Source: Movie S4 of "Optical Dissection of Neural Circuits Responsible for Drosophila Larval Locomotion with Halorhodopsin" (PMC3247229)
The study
The authors express light-driven proteins in chosen neurons of Drosophila larvae with the Gal4/UAS system and film how light changes crawling, which normally occurs by waves of muscle contraction passing from tail to head. Most of the work uses halorhodopsin (eNpHR), a chloride pump that silences neurons in yellow light.

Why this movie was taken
It is a comparison case, in which motor neurons are activated by light instead of silenced. OK6-Gal4 drives the channelrhodopsin variant H134R-ChR2 in motor neurons. The movie is a single greyscale view, 640 by 480 pixels, of a whole larva; no fluorescent marker is described for it. The paper's larval crawling videos were taken through a stereomicroscope at 30 frames per second, with third-instar larvae at 25°C; it is not stated separately that this applies here. The colour, strength and timing of the ChR2 light are not given, and no clock or scale bar is visible in the frames supplied.

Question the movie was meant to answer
Do the larva's posture, body length and movement change when its motor neurons are stimulated with light, and if so, how and when?

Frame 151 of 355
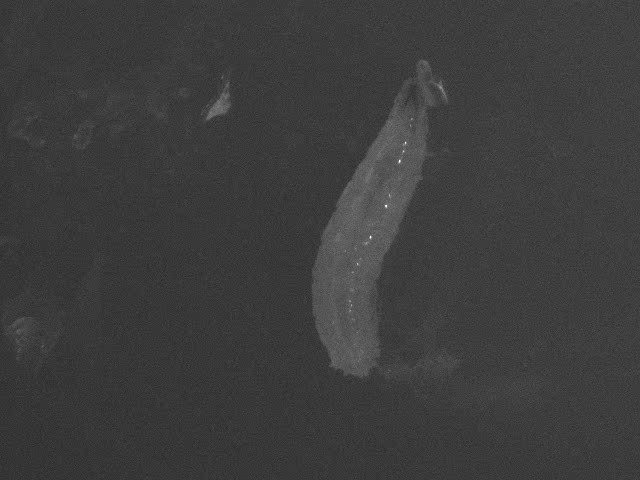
This larva moves on a fluid-filled, muscular body wall. In each segment, motor neurons in the ventral nerve cord send axons to the body-wall muscles and release glutamate to make them contract. Central circuits normally stagger this output so that contraction passes from tail to head, while relaxed segments are re-extended by their neighbours and by the pressure of the body fluid.

OK6-Gal4 puts H134R-ChR2, a light-gated cation channel, into these motor neurons. Light should depolarise many of them together and bypass that timing. If enough fire at once, the segments should contract simultaneously, shortening the body and stopping the wave; silencing them would instead be expected to remove muscle drive.

Here the larva is extended and gently bent, roughly four to five times longer than wide, so its longitudinal muscles are not strongly contracted along the whole body. The tapered end, with dark internal structures that are probably the mouth-hook skeleton, is likely the head; the blunt end with a fringe of small projections fits the tail and its papillae. No sharply constricted segment marks a wave. One frame cannot show whether the larva is crawling or pausing, or whether the ChR2 light is on, so this posture is only a provisional reference.

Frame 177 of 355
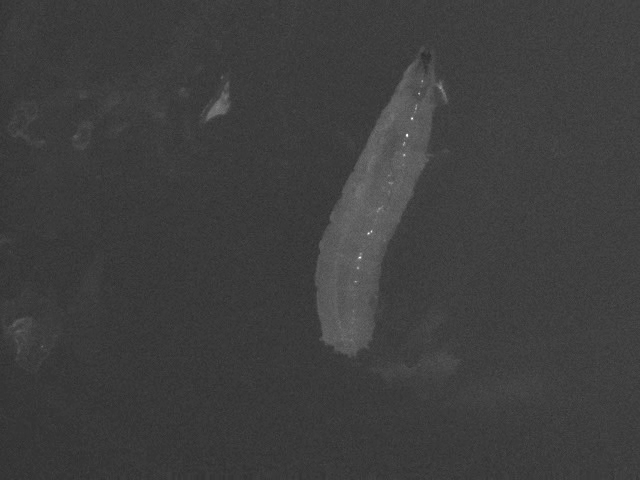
The larva is now crawling forward rather than pausing. The head end pushes forward first, by about a tenth of body length in the first half of the interval, while the tail is drawn up at the same time and a little longer, by about seven percent. Both ends then stop, and overall length is nearly unchanged. Travel led by the tapered end, where the dark probable mouth hooks now sit at the tip, supports the earlier head assignment.

This fits the handover between two forward peristaltic waves. One wave probably finishes in the thorax and carries the head forward; in other work on third-instar larvae, head and tail advance together at this point and the tail contraction starts the next wave (PMC9199175). After the tail stops, surface folds in the rear half shift headward in turn, so the next wave has probably entered the abdomen, though I can follow it only to about mid-body.

The motor neurons are evidently not driving all segments at once, since the body does not shorten as a whole. The ChR2 light is therefore probably off, or too weak to override central timing, although the frames do not show which.

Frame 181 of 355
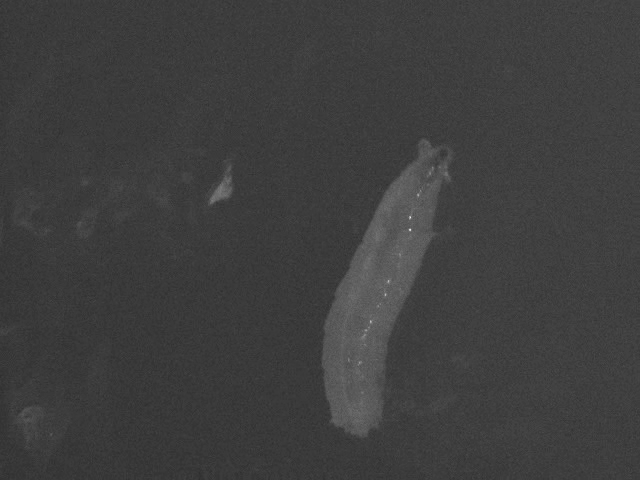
The larva draws in and bends its head while its tail holds still. The apparent backward slide is not crawling: nearby debris shifts with the larva, so the dish or the view moved. Measured against that debris, the tail stays in place, and the head barely changes until the last frame. There the tapered tip pulls back and swings to one side with the dark probable mouth hooks, uncovering a small fragment of debris it had been passing over. Body length falls only by roughly five percent, nearly all at the front.

Head and thoracic muscles have probably shortened, more strongly on the bending side. This could be an ordinary head sweep, or a withdrawal triggered by the jolt, since larvae are known to retract the head when touched or shaken. It could also be the first sign of ChR2 drive, but trunk segments have not visibly shortened, so body-wide motor neuron activation is not yet evident.

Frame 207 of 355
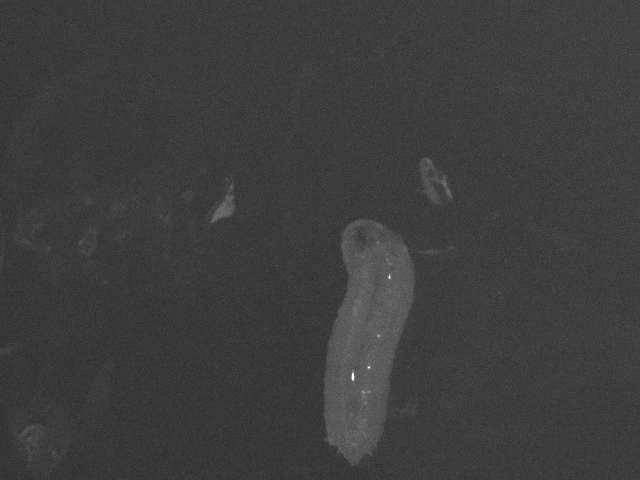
The larva sweeps its head to one side, then pulls it in and bends it the other way, without striding. Against nearby debris, the front first curls while still tapered. It then withdraws into a rounded end with the dark mouthparts drawn inside, leaving the body roughly 15–20 percent shorter. Because debris is nearly still during the withdrawal, this is real muscle action.

Uneven left-right contraction probably makes the bends, while longitudinal muscles on both sides shorten the head and thorax. The tail stays put until late, then tapers and pushes back slightly, perhaps from displaced body fluid or the start of a backward wave.

This fits head casting followed by a defensive retraction. Early ChR2 drive could also shorten the front, but the reversing bend and largely uncontracted rear argue against uniform motor neuron activation so far.

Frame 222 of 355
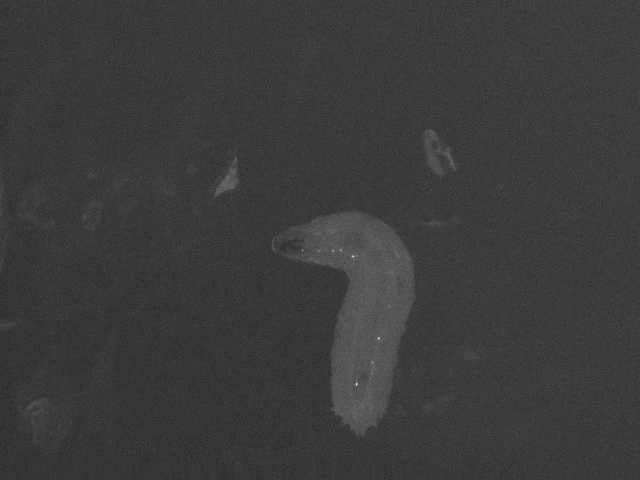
The larva re-extends its head into a sharp sideways turn, with no stride. The rounded front end opens into a tapered head pointing to the side it was already bending toward, and the dark mouthparts return to the tip. Most of this extension comes early and then slows, ending near a right angle to the trunk. The tail scarcely moves against the debris, so the rear is probably an anchor.

Longitudinal muscles on the inner side of the bend are probably contracted, while outer muscles lengthen and body fluid pressure pushes the head out. Body length along the curve recovers much of its earlier loss. That makes the retraction brief, and some of the apparent shortening may have been the head tilting out of view. The still tail also weakens the idea of a backward wave.

This fits a reorienting head cast or turn after disturbance. An extended, one-sided bend argues against sustained, uniform ChR2 drive here.

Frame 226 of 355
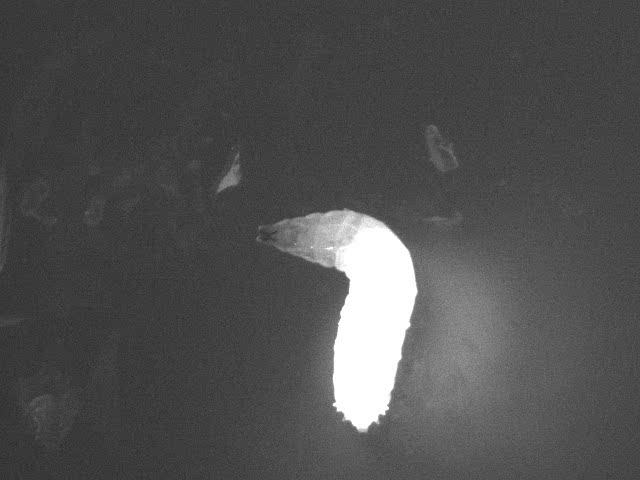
The larva is still extending its head when a strong beam, probably the ChR2 stimulus, reaches its body. A faint glow first appears beside the tail, then light falls on the posterior trunk and spreads to the bend, leaving the head less lit. This brightness is scattered light saturating the camera, not a readout of neural activity. Its arrival supports the earlier view that the preceding casts and retraction were the larva's own behaviour.

The light now covers motor axons and their terminals in the trunk, and probably part of the ventral nerve cord near the bend. H134R-ChR2 there should be starting to depolarise the motor neurons, but the body has not shortened: the tail holds still and the head pushes slightly farther out. The margins look more notched in the last frame, perhaps early segmental muscle tension, though brighter lighting could simply reveal existing folds. Contraction normally lags neuronal depolarisation, so the lack of response this soon does not rule out effective activation.

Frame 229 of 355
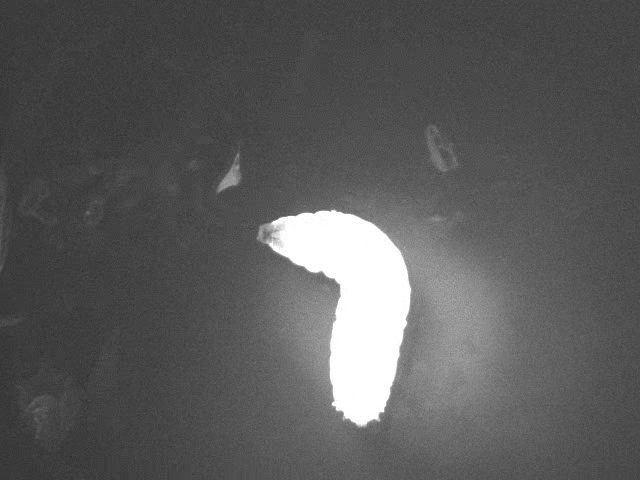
The larva begins to tighten at both ends, probably the first visible effect of ChR2 on its muscles. The beam spreads forward over the thorax to just behind the mouthparts, so it now probably covers the whole ventral nerve cord as well as the motor axons in the trunk. The body holds its shape until the last step. Then the tail draws in, the trunk shifts toward the inner side of the bend, and the pointed snout turns blunt around the dark mouthparts. Length along the curve falls by roughly six percent; debris stays put and camera saturation would enlarge the outline, so this is probably real shortening.

H134R-ChR2 is probably depolarising motor neurons in many segments, and their glutamate release is starting to shorten longitudinal muscles together. The more scalloped front margins fit segments bulging as they tighten, though brightness also sharpens them. Near-simultaneous change at head and tail favours this over a tail-first stride, but a startle response to light remains possible this early. The bend persists, so contraction is still far from complete.

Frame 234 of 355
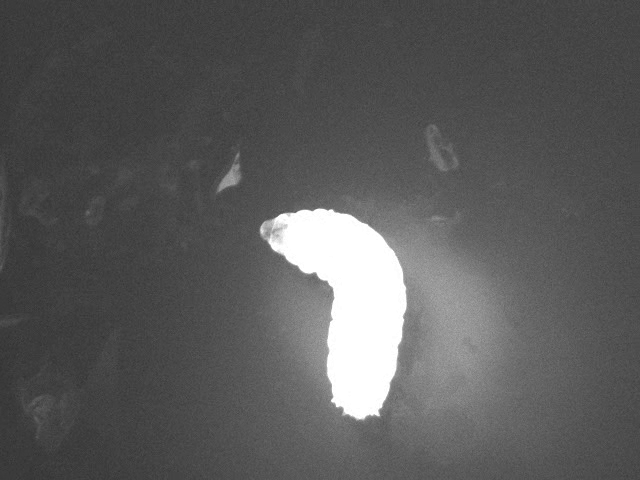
The larva keeps tightening along its whole length, as expected if H134R-ChR2 is driving motor neurons in many segments at once. The tail draws in a little farther and its end flattens, the snout becomes rounder and pulls back slightly, and the trunk thickens a little while the debris stays still. Length falls by only about another three percent, in small steps with no sudden twitch.

Longitudinal muscles are probably shortening segment by segment while the nearly constant volume of body fluid pushes the relaxed cuticle outward. This would explain the deeper scallops along the thorax and trunk, which are harder to put down to brightness now that the lighting is almost steady. No constriction travels from tail to head, so this does not look like a stride.

The bend persists but opens by several degrees, and its outer curve is drawn toward the inner side. A curved body that tightens along its length would be pulled inward in this way, so the shift needs no stronger contraction on one side. A startle response to light still cannot be excluded.

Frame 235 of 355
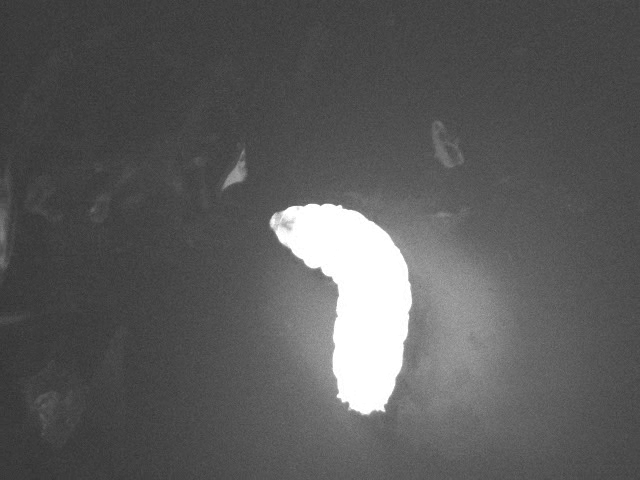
The larva pulls its head in a little further while the rest of its body holds its length. Most of the apparent movement is a shift of the dish or view, since the debris moves with the larva. Measured against that debris, the tail and the outer curve of the bend stay in place. Only the snout retreats, by roughly two percent of body length, and its dim cap around the dark mouthparts becomes shorter.

Muscles of the head and front thorax have probably shortened, folding the soft, telescoping head segments back toward the thorax. This fits continued H134R-ChR2 drive of motor neurons, with the thin front end yielding more easily than the thicker trunk, but that is a guess. A withdrawal confined to the head also fits a startle response to light or to the jolt, so this step adds little evidence for simultaneous body-wide contraction. The bend and scalloped segments persist, and no wave passes along the trunk.

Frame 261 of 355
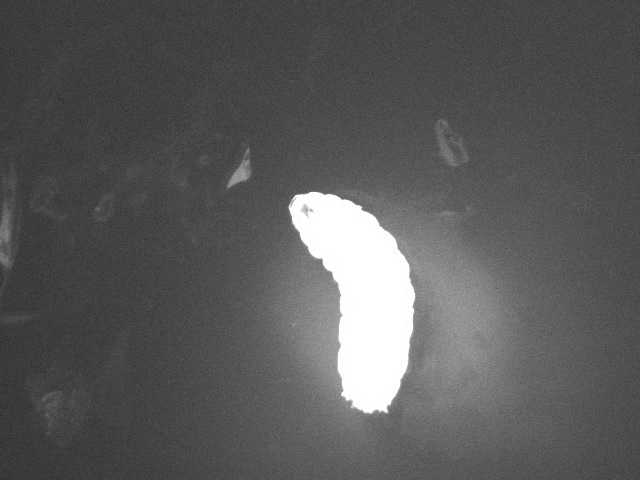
The larva stays contracted and slowly straightens, which fits H134R-ChR2 driving motor neurons on both sides of the body. The snout retracts quickly at first, leaving the dark mouthparts behind a blunt tip. Length along the curve falls by roughly another three percent, nearly all within about 0.2 second (at 30 frames per second), and then stays level. The head and thorax meanwhile swing gradually outward, opening the bend from about 60 to 50 degrees while the tail holds its place against the debris and the segments stay scalloped.

The bend probably came from stronger contraction on its inner side. If light now recruits the outer muscles too, tension would even out and the body would straighten. Most of the straightening comes after shortening has ended, so slow relaxation of inner muscles may contribute. Relaxation alone, however, would be expected to lengthen the body rather than keep it short.

No wave passes and no new head cast begins. This sustained, short posture weakens a brief startle as the explanation, although light-induced freezing remains possible. Some curvature persists, so the two sides are not fully balanced.

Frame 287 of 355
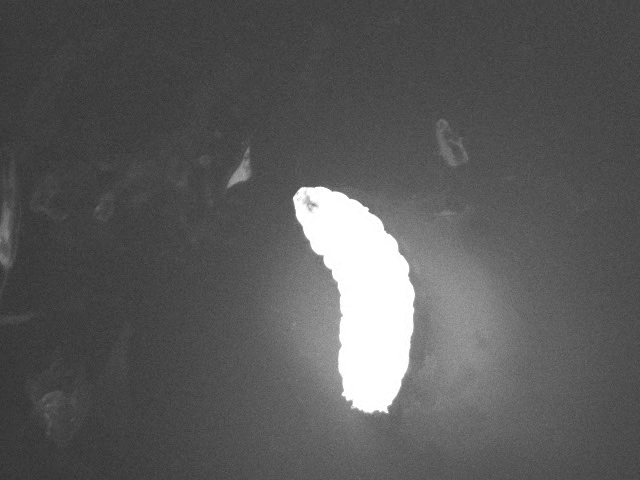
The larva holds its shortened, scalloped posture under steady light, which fits sustained H134R-ChR2 drive keeping muscle tension up in many segments at once. The tail stays fixed against the debris, the trunk keeps its width, and no constriction travels forward. A crawling larva would normally pass waves along its body, so locomotion remains arrested.

The only clear change is slow: the head and thorax swing outward by another two to three percent of body length, opening the bend a little more. Length along the curve stays about the same, so shortening remains complete. Muscle force has probably reached a balance with body fluid pressure and the stretched cuticle.

As in the later part of the previous interval, the body straightens without shortening, so a balanced recruitment of outer muscles and a slow relaxation of the inner ones both remain possible. Light-induced freezing also remains possible; release when the light goes off would link the posture to the light, but would not by itself exclude freezing.

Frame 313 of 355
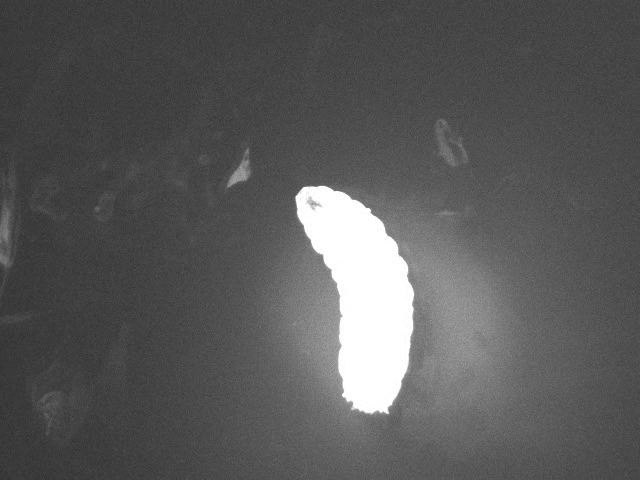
The larva stays short and scalloped with almost no change, so the contraction has settled into a plateau while the light remains on. The tail, trunk width and length along the curve all hold steady, and no wave passes. Only the head and thorax drift outward, by about one percent of body length, so the straightening has nearly stopped and some bend remains.

Such a steady hold fits the channel: in other work, the H134R change gives ChR2 larger sustained currents in continuous light. Motor neurons could therefore keep firing and releasing glutamate without muscle tension visibly fading, though the frames show posture, not firing. If the movie runs at 30 frames per second, the larva has now gone nearly three seconds under light without a stride, whereas larvae crawling at about 25°C usually take around one second per stride. This makes an ordinary pause between strides less likely, but light-induced freezing still cannot be excluded.

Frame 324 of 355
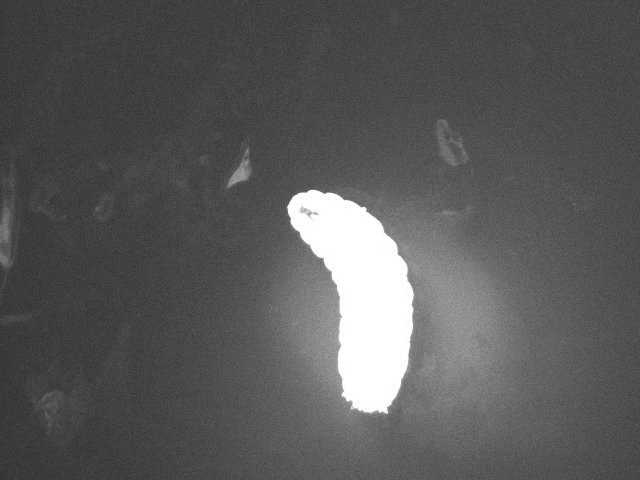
The larva's front end bends back toward the inner side of the curve, while its trunk stays contracted under steady light. The head holds still at first, then swings steadily by about five percent of body length. Its mouthparts turn with it and its tip becomes rounder. The debris and tail stay in place, trunk width and length along the curve barely change, and no wave passes, so crawling remains arrested.

Inner-side muscles of the head and thorax have probably shortened more than their partners, reversing the slow straightening. The plateau therefore describes the trunk better than the front end. Uniform, constant H134R-ChR2 drive alone would not readily explain this new asymmetry. Central circuits may still be steering the head on top of the light-driven tension, particularly if the front receives less light. Uneven channel expression or fatigue of the outer muscles could also contribute. Renewed head movement argues against complete behavioural freezing, but does not show what holds the trunk short.

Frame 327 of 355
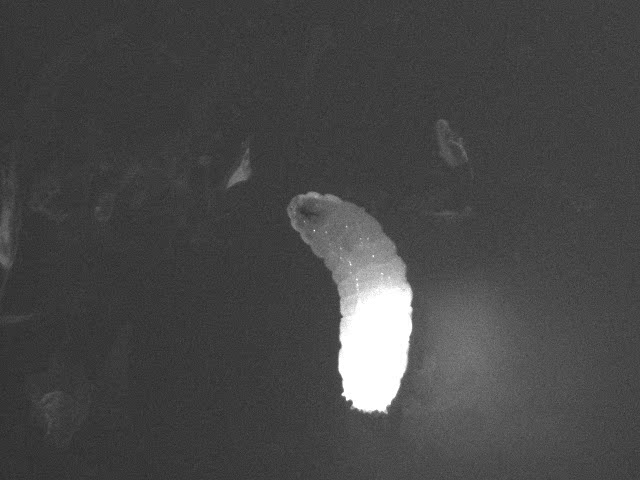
The larva keeps its shortened, scalloped posture even as the stimulating light starts to leave it, head first. The bright zone draws back to behind the thorax, then to roughly the posterior half of the trunk, while snout, bend and tail hold still. The slight narrowing of the outline is no more than the loss of camera glare would produce.

The front is no longer saturated, yet its segments still bulge, so the scallops are real folds of contracted body wall, as earlier notes suspected.

The ventral nerve cord probably now lies largely outside the beam, though motor axons and terminals in the rear are still lit. In other work H134R-ChR2 closes within tens of milliseconds, but muscle tension and folded cuticle recover more slowly. At 30 frames per second only about 0.1 second has passed, so this lack of relaxation does not count against light-driven contraction. If the front re-extends next, that would link the posture to the light.

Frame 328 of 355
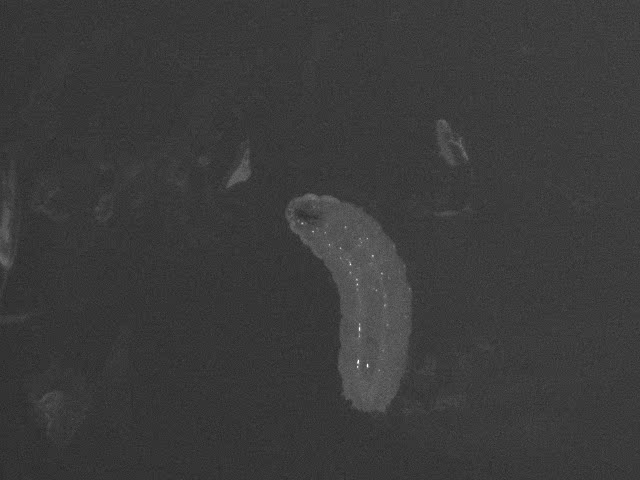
The larva is still short and bent just as the stimulating light leaves its whole body, so its muscles have not yet visibly relaxed. The tail, trunk width and bend match the previous frame, and any head shift is too small to count. Without camera glare the body is only about three and a half times longer than wide, against four to five at the start, so the compact shape is real.

H134R-ChR2 in the motor axons should now be closing, ending the light-driven depolarisation. Probably no more than about 0.05 second has passed. Calcium left in the muscles probably holds tension for longer, and the stretched cuticle and body fluid need time to rebound.

The margins look smoother in dim light, so the beam probably exaggerated some of the scalloping; this is not evidence of relaxation. The next frames test whether the body lengthens and crawling returns once the drive has gone.

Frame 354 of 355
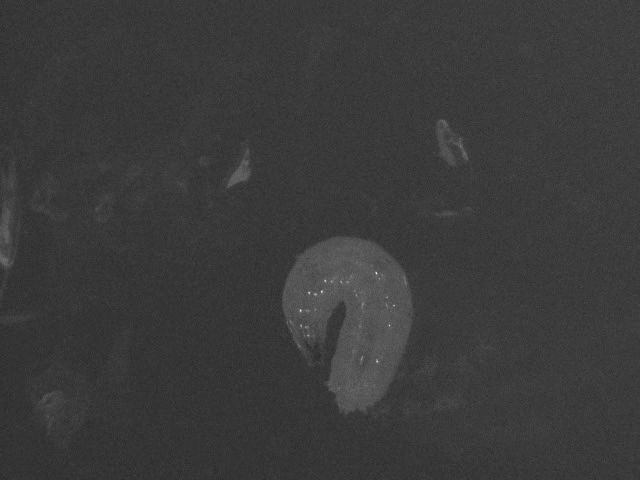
The larva regains its mobility once the light is gone, but it turns rather than crawls. For roughly the first 0.1 second (at 30 frames per second) it barely moves. The head and thorax then swing quickly toward the inner side, and the blunt snout re-extends into a tapered tip with the mouthparts at its end. The body finishes as a tight U, and the movement slows over the last few frames. The tail does not advance, but its tip pivots sideways toward the inner side by about five percent of body length, so the whole trunk joins the curl. No forward stride appears.

The outer edge lengthens by roughly a fifth and loses its scallops, while the inner edge shortens, so length along the midline recovers only about ten percent. As H134R-ChR2 closes, outer muscles probably relax and body fluid re-inflates the front. Passive rebound would not produce so strong a bend, so central circuits are probably driving inner-side muscles again.

Release on this timing links the shortened, arrested posture to the light, as predicted, but does not exclude light-induced freezing without a control larva. The turn could be a large reorienting cast or an escape-like curl; no rolling is evident.

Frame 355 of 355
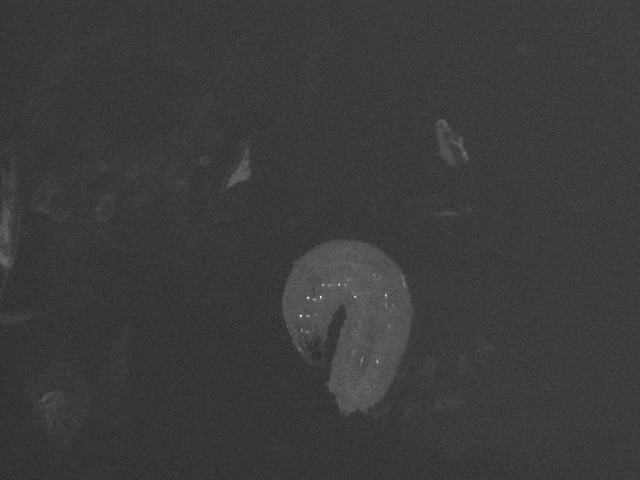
The larva holds its tight U-turn, with one small real change: the bend draws in toward the tail by roughly one percent of body length. The outer curve and the inner notch shift together, while tail, snout tip and debris stay still. Muscles in the trunk or thorax have probably shortened slightly between the two ends. One frame, probably no more than about 0.05 second, cannot show whether this begins a stride or only settles the turn. No wave is visible.

The movie therefore ends with bending restored but crawling not yet resumed. Under light the larva became shorter and scalloped and stopped striding; after the light left, its front re-extended and turned vigorously. This sequence fits H134R-ChR2 driving motor neurons in many segments at once, replacing staggered output with sustained tension, then releasing central control. The head's movement under light suggests that override was incomplete. In other work, larvae with motor neuron H134R-ChR2 but no added retinal, which the channel needs, did not contract in blue light (PMC4971487). That favours the channel over a response to light itself, but no such control is filmed here.

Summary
Larval crawling depends on central circuits that activate motor neurons segment by segment. Body-wall muscles contract in sequence, and body fluid helps re-extend relaxed segments. Times below assume 30 frames per second and are good to about 0.05 s, because every third frame repeats the one before. Frames 1–150 are a title card naming an "accordion-like contraction induced by ChR2".

From frames 151–177 (about 5.0–5.9 s), the extended larva crawled forward: its head and tail advanced as one wave ended and the next probably entered the rear. By frame 222 (7.4 s) it had cast its head, briefly retracted and turned sharply. A bright beam, probably the ChR2 stimulus, reached the trunk at frames 225–226 (7.5 s). Head and tail drew in by frame 229, and most of the shortening was over by frames 235–238 (7.9 s). The larva then held a compact, scalloped posture. No stride occurred, although the bend slowly opened and the head swung back by frame 324 (10.8 s). H134R-ChR2 probably drove many motor neurons together, sustaining muscle tension. The light left by frame 328 (10.9 s). Within a second the front re-extended and swung into a tight U, but crawling had not resumed at frame 355 (11.8 s).

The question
The movie answers it partly. Posture, length and movement all change with light. The larva becomes about 14 percent shorter than at frame 222, or about 18 percent shorter than at frame 226, when its head was farthest out; its segments bulge and it does not stride. Shortening is visible by frame 229, about 0.1 s after the beam reaches the body, and levels off after roughly 0.4–0.5 s. Frames 328–354 show release: midline length recovers about ten percent and vigorous bending returns. The timing supports motor neuron activation. So does other work: similar larvae shortened to about 78 percent of head-tail distance for as long as blue light lasted, and did not contract without added retinal (PMC4971487). The same paper's Movie S1 shows the opposite order with eNpHR: the larva stays long under light and shortens by about a quarter after it ends. However, this larva was already turning rather than striding before the light, and this is one larva, one pulse and no ChR2-free control. A contribution from light-induced freezing remains possible, although larvae in other work answer light mainly with pauses, head swings and turns (PMC2711092).

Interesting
First, length and bend changed on different time scales. Most of the shortening took about 0.4 s (frames 226–238), whereas the bend went on opening until about frame 300, at constant length. Outer muscles may be recruited slowly, or inner ones may relax. Confidence in the two time courses is high, in their cause low. Muscle recordings on both sides during graded light, with calcium imaging at a wavelength that spares ChR2, could separate these.

Second, the head swung toward the inner side under steady light (frames 313–324) while the trunk stayed short. Central steering may persist, or ChR2 drive may be uneven. The movement is clear; its cause is uncertain. Uniform illumination, and silencing central input while stimulating motor axons, would test this.

Third, the U-bend after light (frames 328–354) was tighter than the bend before it and to the same side, and the tail pivoted into it. An interrupted turn may have resumed, circuits may have rebounded, or light may have provoked escape. Confidence is low from one trial. Repeated pulses during left, right and straight postures, with ChR2-free and light-blind controls, would distinguish them.

